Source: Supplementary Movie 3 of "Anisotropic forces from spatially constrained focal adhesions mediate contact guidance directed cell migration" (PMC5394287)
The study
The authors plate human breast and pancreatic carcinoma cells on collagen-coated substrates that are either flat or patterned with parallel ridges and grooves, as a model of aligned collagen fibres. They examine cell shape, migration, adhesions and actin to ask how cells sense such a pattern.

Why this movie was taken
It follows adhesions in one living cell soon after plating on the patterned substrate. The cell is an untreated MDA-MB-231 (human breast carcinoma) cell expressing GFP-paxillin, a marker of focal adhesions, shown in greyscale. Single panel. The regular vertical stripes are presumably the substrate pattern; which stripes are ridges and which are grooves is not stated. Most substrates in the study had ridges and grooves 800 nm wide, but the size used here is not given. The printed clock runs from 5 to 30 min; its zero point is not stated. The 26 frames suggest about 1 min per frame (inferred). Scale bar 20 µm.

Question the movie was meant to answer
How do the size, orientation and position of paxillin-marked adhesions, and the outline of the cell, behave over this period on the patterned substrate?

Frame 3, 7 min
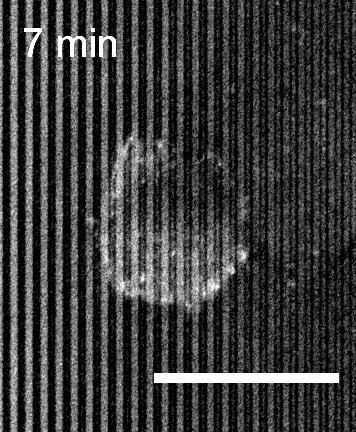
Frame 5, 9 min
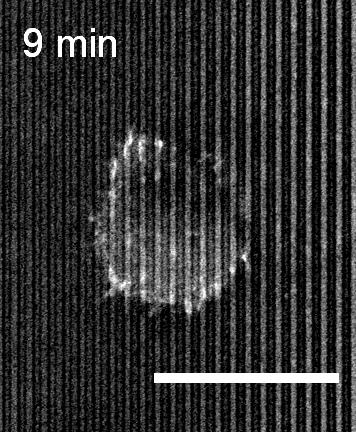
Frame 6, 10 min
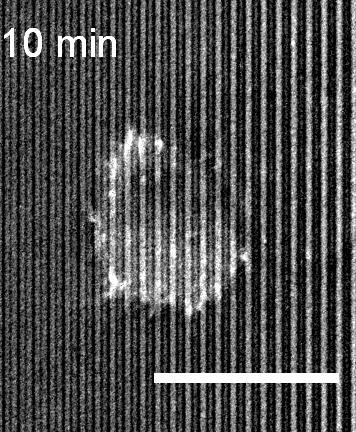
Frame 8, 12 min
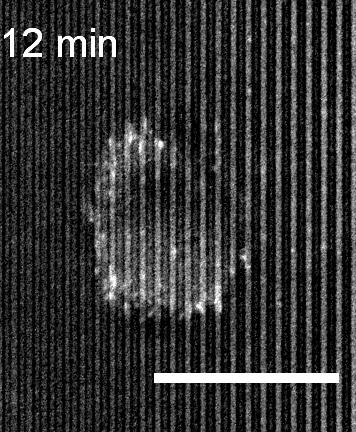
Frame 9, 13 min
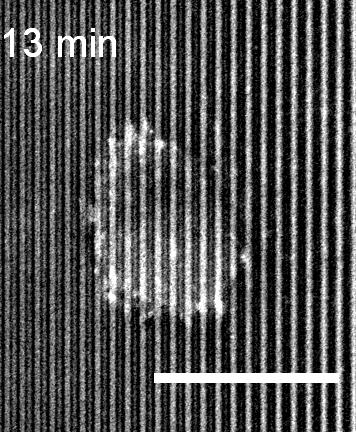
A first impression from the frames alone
The other relief level may carry a continuous, unaligned adhesion architecture. Most frames show paxillin broken into streaks along one set of stripes. At 7-8 min the rim instead looks like a thin, nearly continuous curve crossing stripes, and at 26 min curled arcs at the dense end and a faint transverse band inside the flank stand out. The two focus changes may act as accidental optical sections: aligned anchorage at one height, and membrane-following or cross-stripe paxillin at another. Inference: the cell could combine a guided contact layer with an unguided edge spanning the relief. Out-of-focus blur could also turn separate streaks into a smooth rim.

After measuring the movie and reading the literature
Smooth adhesion rim is mostly stripe artefact
In three frames of one cell the ridged surface's own glowing stripes reverse and fill the gaps between adhesions, so the cell edge looks continuous although the adhesion signal left after removing the stripes has hardly changed.

The claim was that three odd frames (7, 8 and 26 min) reveal, by accidental refocusing, a second adhesion layer: a continuous rim crossing the ridges. This is one cell with two such events, and there is no z-stack, so height itself cannot be tested.

The appearance is real in the raw pixels. The substrate glows in stripes of about 1.6 µm period, matching 800 nm ridges and grooves. At the field centre they invert in all three frames and revert afterwards. In other frames only the left side is inverted, which suggests a tilted substrate and small focus steps; that cause is inferred.

Does paxillin change with the stripes? I subtracted from each frame its own stripe profile, measured outside the cell. At the top end the streaks stay in the same columns in three of three frames: frame 3 matches frame 2 at 0.83 (raw -0.47), frame 4 matches frame 5 at 0.92 (raw 0.05), and frame 22 matches frames 21 and 23 at 0.98 and 0.95 (raw 0.37 and 0.11). The phase of this signal does not flip when the background does. Adding artificial paxillin between the streaks, equal to them in strength, would have lowered the match to frame 5 to 0.11 and 0.45, and frame 22's to 0.66. Streaks from neighbouring frames laid on the odd frames' stripes recreate the smooth rim and predict the frames better than stripes alone.

Several results are weaker. Frame 2's lower rim matches frames 3, 4 and also 5 poorly, and it is partly saturated, so I do not use it. Frames 3 and 4 do match frame 5 there (0.72, 0.84). At the lower end of frame 22 the match is good (0.87, 0.78), but the injected control barely changes it, so that test says little. A layer below half streak strength at the top of frame 3 is also possible.

The 26-minute details are not special: arc-like groups are visible in frames 18-26, and the transverse band, at 2.7 sigma, lies among unrelated rows reaching 4.1.

The paper says adhesions at this spacing sit on both ridges and grooves. It plots this cell in Supplementary Fig. 2e,f; the adhesion-area panel appears to have no point at 7, 8 or 26 min. Movie 2 shows no flip and Movie 4 is too faint to test.

Conclusion: mainly an optical artefact, with no evidence for a separate unaligned layer, though a faint one is not ruled out.

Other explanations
(a) Real continuous, unaligned paxillin at the other relief level. For: raw appearance; the paper places adhesions on both ridges and grooves at 700 nm spacing or more. Against: equal-strength signal rejected at the top end in 3 of 3 frames and the bottom rim in 2 of 3. Not excluded: a faint one, or one at the bottom of frame 22. About 4%.
(b) Defocus blur of the streaks as main cause, the first reader's own rival. For: focus probably moves. Against: symmetric blur does not reverse phase, and subtraction alone restores separate streaks. Not tested with a measured point-spread function. About 4%.
(c) Real one-minute adhesion turnover. Against: subtracted top-end patterns before and after agree, and the change coincides with the flip outside the cell. About 2%.
(d) Frame-22 arcs and band as height-specific. Against: arc-like groups persist in frames 18-26; the band is within row noise.

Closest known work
PMC5394287 (source, opened; nearest): adhesions confined on both ridges and grooves at 800 nm. Same: both levels can hold adhesions. Differs: no continuous cross-stripe layer, no stripe artefact described.
PMC2995739 (opened, passages only): periodontal fibroblasts on nanogrooves carry aligned adhesions at cell ends and, at the sides, protrusions with adhesions and actin perpendicular to the long axis. Same: both orientations in one cell. Differs: stained cells, separation by position and not height.
PMC5915387 (abstract opening only): basal membrane bends into gratings. Differs: no live paxillin.
Left as new: nothing biological; only the caution about stripe inversion in this movie. One search on such imaging artefacts found no match, which does not show it is unpublished.

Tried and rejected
First background rows touched the late cell top; replaced by rows 64-84 and 412-431. Polar unwrapping failed on missing edge points; replaced by a column-wise rim. My first frame-22 bottom region included the scale bar (rows 373-382); those numbers are discarded and rerun without it. The 21-22 and 22-23 raw whole-map values in a check also included the bar; without it they are 0.65 and 0.41, and 0.89 and 0.85 after subtraction. Blur fits did not discriminate. Ridge and groove cannot be told apart in this movie.

